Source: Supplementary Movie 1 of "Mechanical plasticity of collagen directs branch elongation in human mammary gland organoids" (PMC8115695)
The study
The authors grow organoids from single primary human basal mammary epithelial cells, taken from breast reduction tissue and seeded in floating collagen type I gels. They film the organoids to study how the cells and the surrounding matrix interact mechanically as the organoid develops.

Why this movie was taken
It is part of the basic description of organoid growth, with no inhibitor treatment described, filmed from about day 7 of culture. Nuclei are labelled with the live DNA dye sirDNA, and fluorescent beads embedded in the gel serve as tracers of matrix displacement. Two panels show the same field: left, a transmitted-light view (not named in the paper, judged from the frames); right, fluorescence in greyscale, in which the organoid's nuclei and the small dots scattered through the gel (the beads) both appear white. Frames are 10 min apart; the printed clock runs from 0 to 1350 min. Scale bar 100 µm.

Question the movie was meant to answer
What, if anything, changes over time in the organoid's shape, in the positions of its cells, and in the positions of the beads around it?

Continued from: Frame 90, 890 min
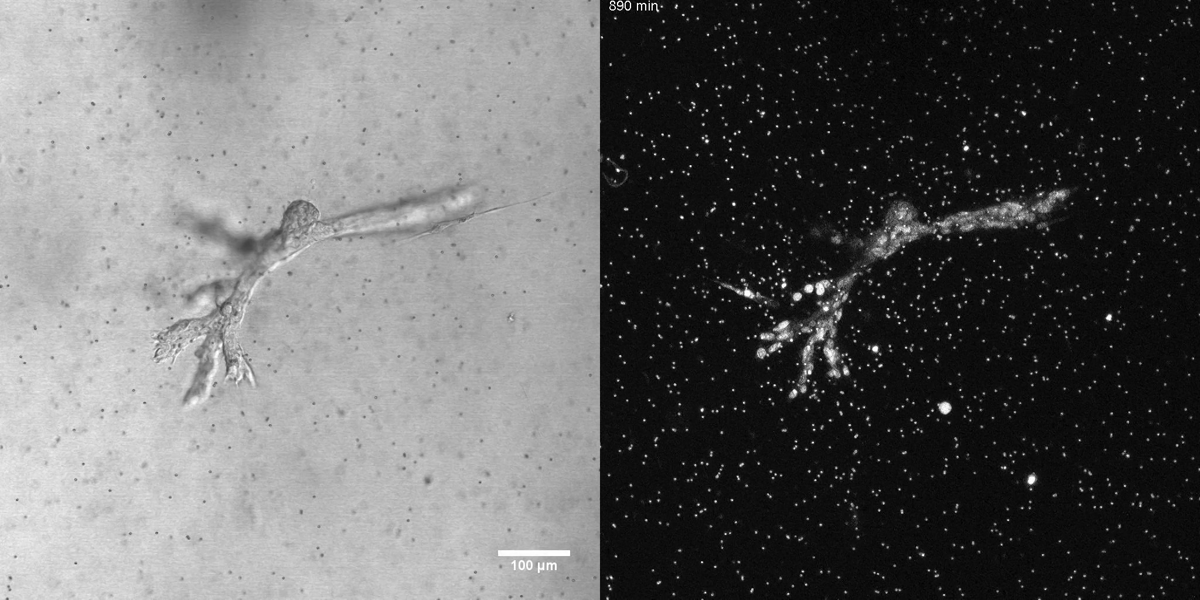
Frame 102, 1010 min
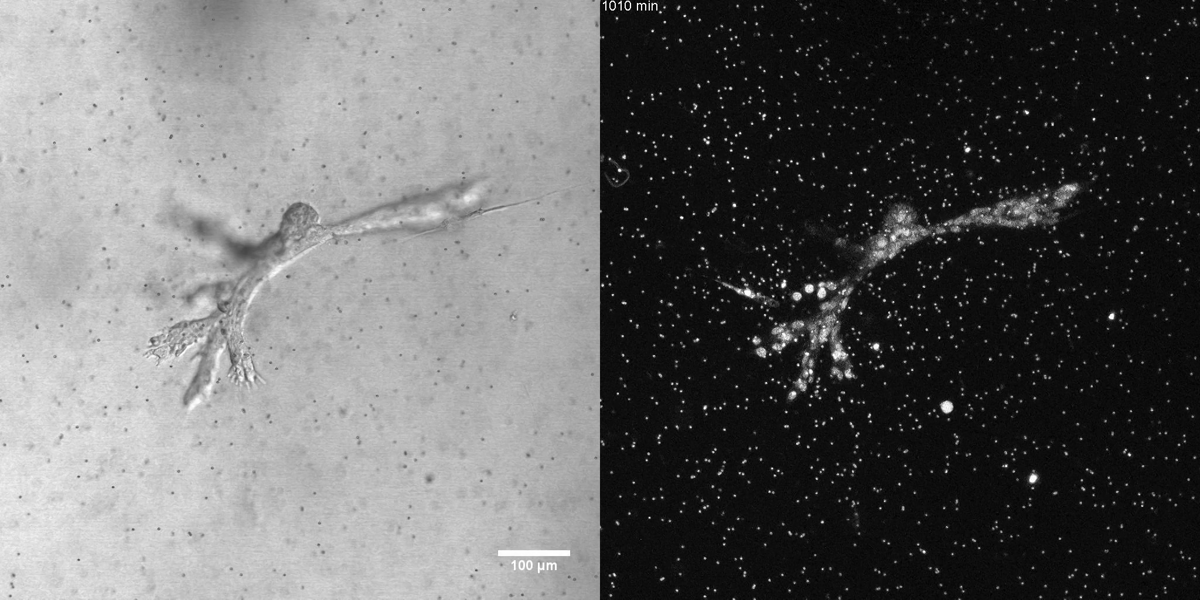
The organoid's collective movement now concentrates in the compact arm, where cells stream outward while the base thins. Nuclei along the arm shift roughly 20-30 µm toward its tip, mostly between 900 and 990 min, crowding the distal part so that the arm becomes club-shaped and tapers to a narrow junction at the rounded body. The tip itself gains only about 12-14 µm, so followers move faster than the front can invade. In related organoids, stalk cells likewise outrun the tip and jam behind it (PMC10903482). Focus may contribute to the apparent thinning.

The rounded body settles about 5 µm toward the fork, so the thin junction may also be stretched between its two sides.

The fingers largely hold position. Cells at the innermost tip keep several short processes without advancing, and the outer finger grows a similar fringe while its front nuclei stay side by side. The middle finger's end sharpens with at most a few micrometres of nuclear advance. These cells are probably testing adhesions.

Pulling on the collagen resumes across the fork: beads beyond the fingers and on the far side of the body approach by about 7 µm, while beads beyond the two ends separate by about 3 µm. The nearby gel loses about 1.2% of its area.

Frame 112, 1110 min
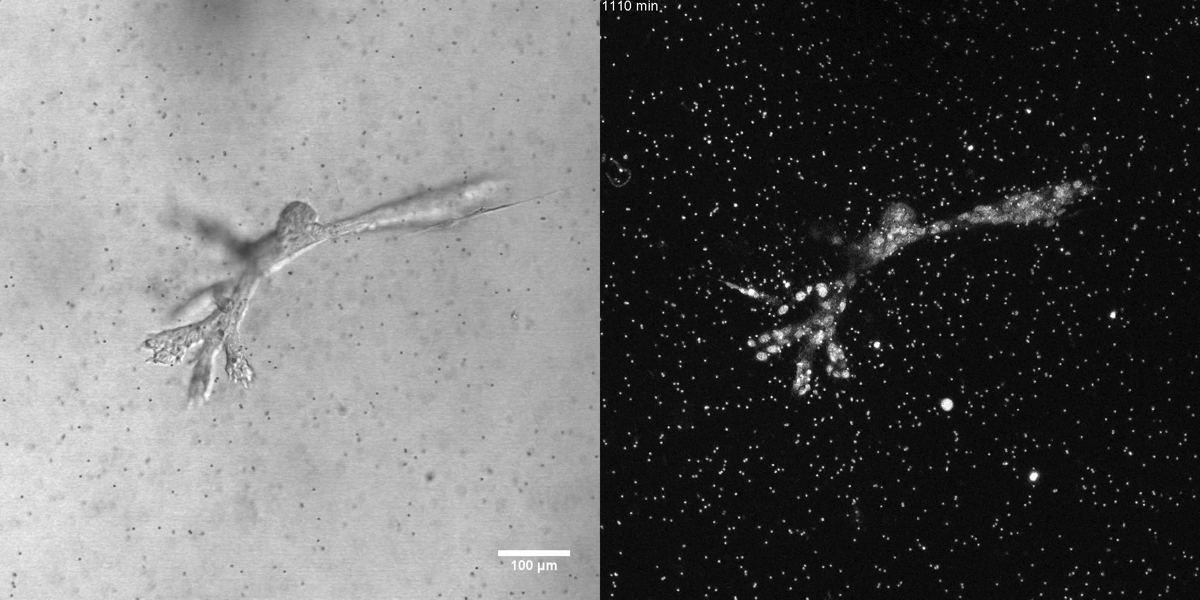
The organoid re-extends its short branch beside the fork, and its cells visibly travel inside it. This branch, blurred and lying next to the outer finger, has been there from the start; now its row of bright nuclei fans outward. The foremost moves roughly 25 µm and the next about 15-18 µm, while the hindmost stays near the fork. Because neighbouring nuclei move by such different amounts and nearby beads barely follow, these cells probably migrate one behind another instead of riding on the gel. A smooth lobe lengthens around them, the second outward excursion of this branch.

The compact arm resumes invading after about 1040 min, its front gaining roughly 15 µm. The dense followers move out with it by a further 5-8 µm and then crowd behind the tip, while the thin base is nearly emptied of nuclei. The rounded body shifts about 5 µm toward the fork.

The middle finger withdraws by 10-13 µm, its single-file end becoming a blunt cluster, probably as front adhesions release. The innermost finger's processes shorten, whereas the outer finger changes little.

The collagen moves in slowly: beads beyond the two ends approach by about 4 µm and the nearby gel loses about 0.9% of its area, with a brief partial rebound around 1050-1080 min.

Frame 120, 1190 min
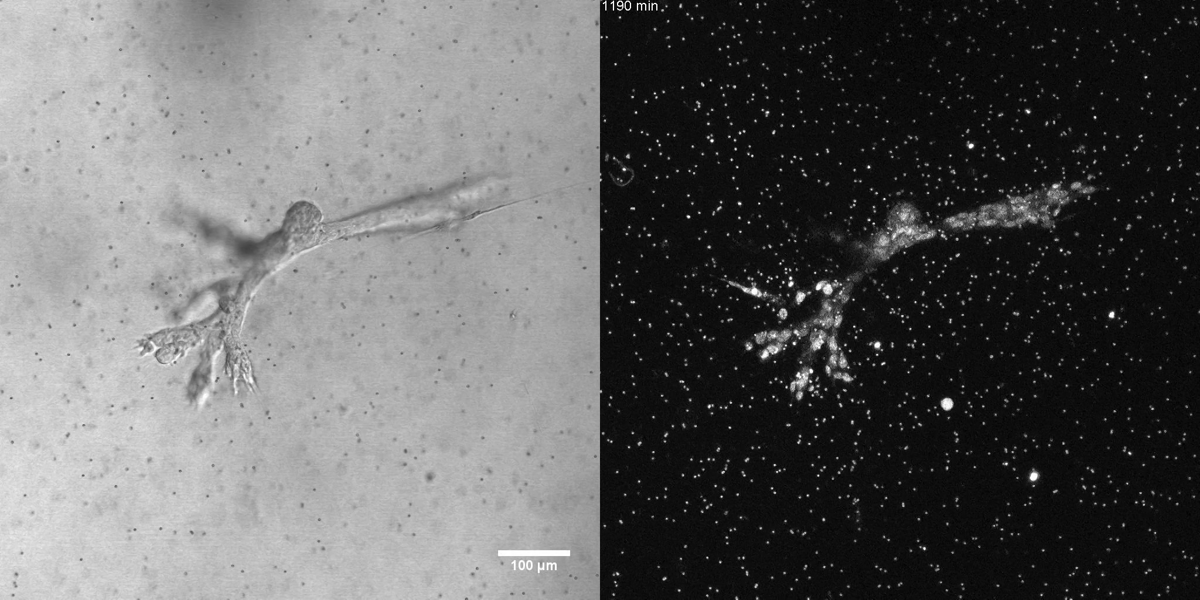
The cells of the compact arm reverse direction. Having crowded behind the tip by 1110 min, the nuclei inside the arm now move together roughly 10-20 µm back toward the rounded body, while the few cells at the very tip hold their ground or gain a few micrometres. The club loosens, the emptied base fills with several nuclei across, and the arm becomes an almost even cylinder by 1190 min. In related organoids, stalk cells that jam against a slower tip turn back in the same way, with an average of about 108 min between reversals (PMC10903482). A narrow, nucleus-poor junction persists between arm and body.

The rounded body shifts about 6 µm toward the arm relative to the gel as a whole, stretching the neck on its other side; pull along the arm, anchored at its tip, is a probable cause.

The collagen converges along the organoid's long axis: beads lateral to the outer finger and beads beyond the arm approach by about 11 µm, and the nearby gel loses about 1% of its area. The tips thus seem to go on pulling while the cells behind them retreat.

The innermost finger's tip spreads thin processes again. The middle finger recovers about 5 µm. The side branch stalls, and by 1190 min its foremost cell looks separated from the lobe behind it.

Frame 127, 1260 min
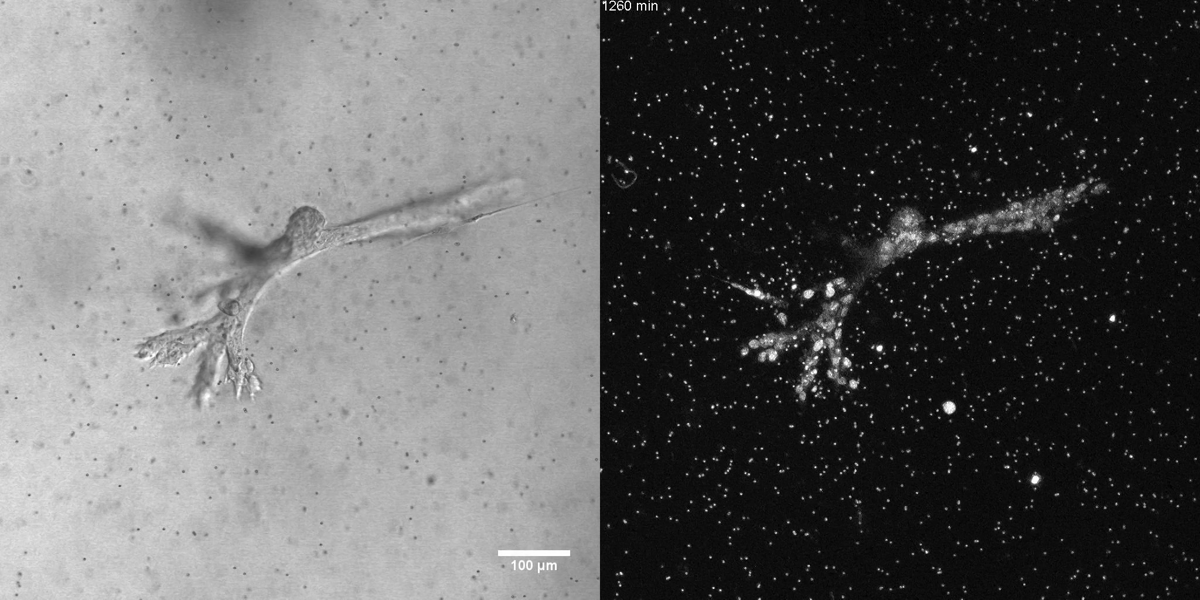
The organoid regains ground at its tips while the backward flow inside the compact arm slows. The arm's tip gains about 10 µm, mostly between 1210 and 1240 min, and its front tapers almost to single file, although nuclei behind it still drift a further 5-10 µm toward the body. A few leaders therefore probably advance and pull while the followers lag, though focus may exaggerate the thinning. The rounded body moves only slightly beyond the drift, ending its approach to the arm.

In the outer finger, side-by-side nuclei string out and the leader advances roughly 8-10 µm, probably by rearrangement. The innermost finger gains slightly less as its nuclei separate, while the middle finger slims without advancing.

The side branch comes apart. Its bright nuclei move about 10-13 µm back toward the neck and its smooth lobe shortens, but its foremost nucleus stays out, dimming, as an isolated cell in front of the lobe. The leader has probably lost contact with its followers, unless a thin connection lies out of focus.

The collagen is pulled in from all sides: opposite beads approach by about 4-5 µm along both directions and the nearby gel loses about 1.1% of its area, as expected if the renewed tip advance depends on traction.

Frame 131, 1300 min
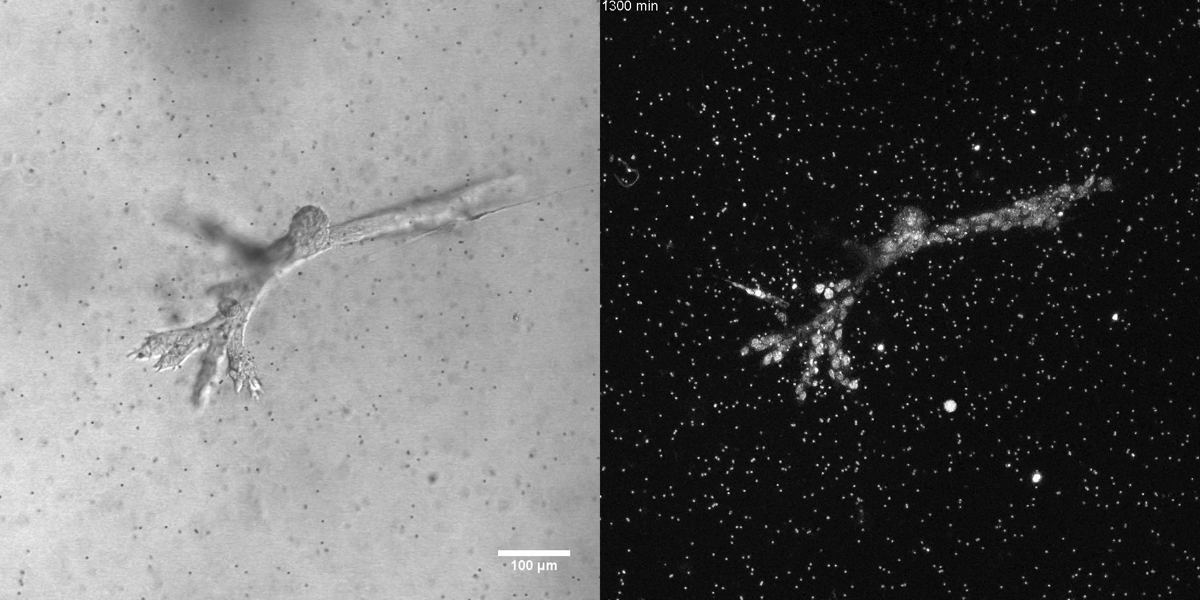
The organoid's side branch keeps drawing its bright cells back toward the fork. The foremost of the bright nuclei retreats about 12-15 µm, mostly by 1280 min, until it almost touches the next nucleus, which moves much less. Nearby beads and the elongated cell also stay put, so the cell moves back by itself instead of riding on recoiling gel. Its front adhesions have probably released, with cell-cell contacts helping to pull it back. Because the nucleus stays sharp, loss of focus does not explain this withdrawal. The former leader does not return: its nucleus, now dim and out of focus, remains as a separate cell where the branch had reached, so the retreat involves only the cells that stayed connected.

The rounded body moves little beyond the drift it shares with the gel. The arm tip gains only about 5 µm and the arm base looks fuller, while the backward flow of nuclei in the arm has stopped.

The outer finger extends thin processes by 1300 min, roughly 10 µm ahead, but its leader nucleus and the other finger tips hold still, as in earlier probing. The collagen is nearly at rest, opposite beads approaching by no more than about 1 µm, so tension may persist but hardly any new displacement is made.

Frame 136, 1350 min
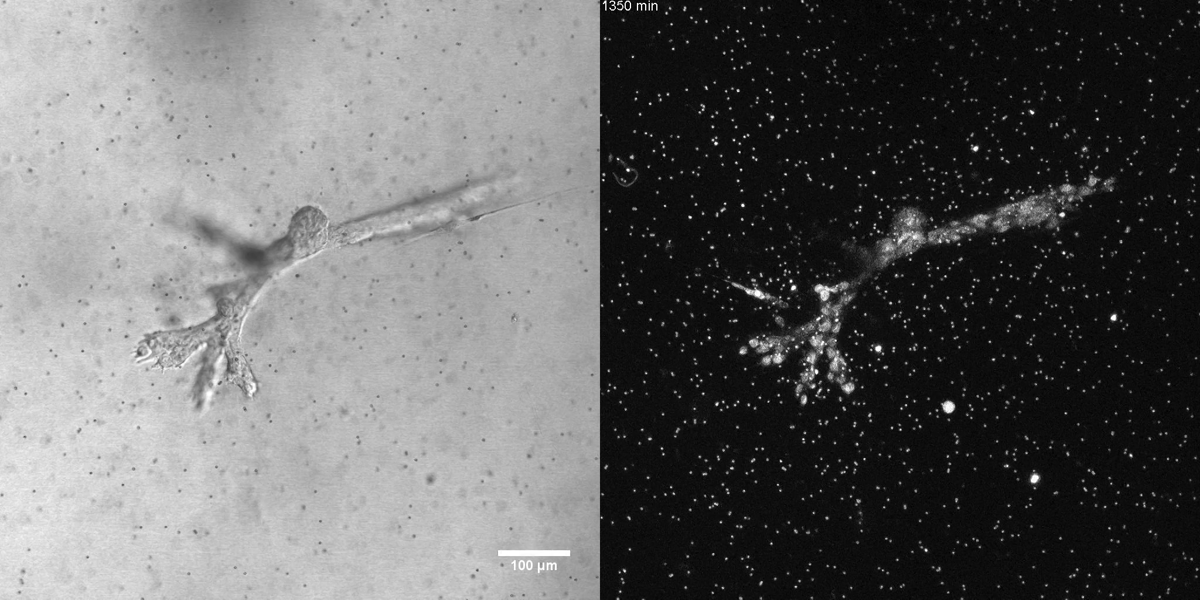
The organoid's fingers end the movie by withdrawing their protrusions rather than following them. In the outer finger, the thin processes sent out by 1300 min are gone by about 1340 min, leaving a rounded end while its leading nuclei stay nearly still. The innermost finger's fringe likewise collapses into a blunt tip, with its end nucleus displaced only a few micrometres. Their adhesions probably failed to mature, so cortical contraction rounded the fronts, though a slight focus change may hide fine processes.

The side branch completes its retreat: its bright nuclei tighten into one cluster continuous with the row at the neck, as expected if cell-cell contacts are gathering them. Its former leader stays behind in the gel as a dim, separate nucleus. Nuclei near the base of the compact arm move outward again while the narrow tip gains only a few micrometres. The rounded body and beads follow shared drift, with little further compaction of the gel.

Over the movie, cells repeatedly moved back and forth and the organoid extended intermittently. Meanwhile the collagen was drawn toward it in episodes, strongest at 240-300 and 440-530 min, with only partial recoil between them; the gel within about 150 µm lost roughly 15% of its area.

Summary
Cells of this human mammary organoid invade collagen as cohesive branches and, throughout, draw the collagen toward themselves. Leaders protrude and grip the matrix, followers rearrange behind them, and actomyosin tension, inferred here, probably links tips, neck and rounded body. Beads converge on the organoid from all sides, fastest at 240-300 min, with partial recoil until about 410 min, renewed pull at 440-530 min and slower episodes later. The compact arm grew in bursts from about 175 µm at 0 min to roughly 285 µm at 1350 min. Its cells streamed 20-30 µm outward by 1010 min, crowded behind the tip, then moved 10-20 µm back by 1190 min. In related organoids, such back-and-forth migration arises when stalk cells outrun and jam behind a slower tip (PMC10903482). The fingers took turns leading, and their fronts advanced by tens of micrometres despite withdrawals. The neck shortened at 530 min and restretched by 660 min. A short branch beside the fork, present from the start, sent cells out and took them back twice; the second time its leader stayed out alone. The rounded body moved less than the tips, mostly toward the fork early on.

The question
The movie answers yes for all three. Shape: frames 0, 830 and 1350 min show the arm lengthening and the fingers spreading. Cell positions: nuclei move relative to neighbours, as in the arm at 1010 and 1190 min and in the side branch at 770, 830 and 1190 min, although focus limits individual tracking. Beads: between 0 and 1350 min, beads beyond the fingers and on the far side of the body approached by about 50 µm, beads beyond the two ends by about 65 µm, and the gel within 150 µm lost roughly 15% of its area. About half of this was reached by 310 min, and only a small part recoiled by 440 min. Uniform drift and rotation cannot produce this. Compaction is strongest near the organoid, which points to the cells, but beads move even at the field's edge, so general gel shrinkage may contribute. In the study's cytochalasin D movie, the gel around an organoid expands, most of it in the first 20 min of the movie, which supports actin-based tension as the cause. This movie itself does not report force, nor separate lasting deformation from held tension.

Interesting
1. A spindle-shaped cell runs beside the compact arm. Its nucleus moved roughly 80 µm along the arm by 890 min, with a process reaching past the tip throughout much of the movie. It may share, or even prepare, an aligned collagen track. The association is clear; guidance is a guess. Collagen reflection imaging and laser removal of this cell would test it.

2. The side branch's leading nucleus went out by 770 min, returned by 830 min, went out again by 1190 min and then stayed outside while its followers rejoined the neck. Contact with followers may decide whether a leader is recalled or lost. I am fairly sure of the excursions, less so of detachment, because a thin connection could lie out of focus. Imaging E-cadherin and membranes in three dimensions, then weakening cell-cell adhesion, would test this.

3. The arm gained about 110 µm without any division I could resolve. Rearrangement and migration may supply much of this growth. Confidence is low to moderate, because 10 min intervals, crowding and focus could hide mitoses, and the DNA dye could affect cycling. Three-dimensional lineage tracking, a cell-cycle reporter and acute division block would separate these contributions.

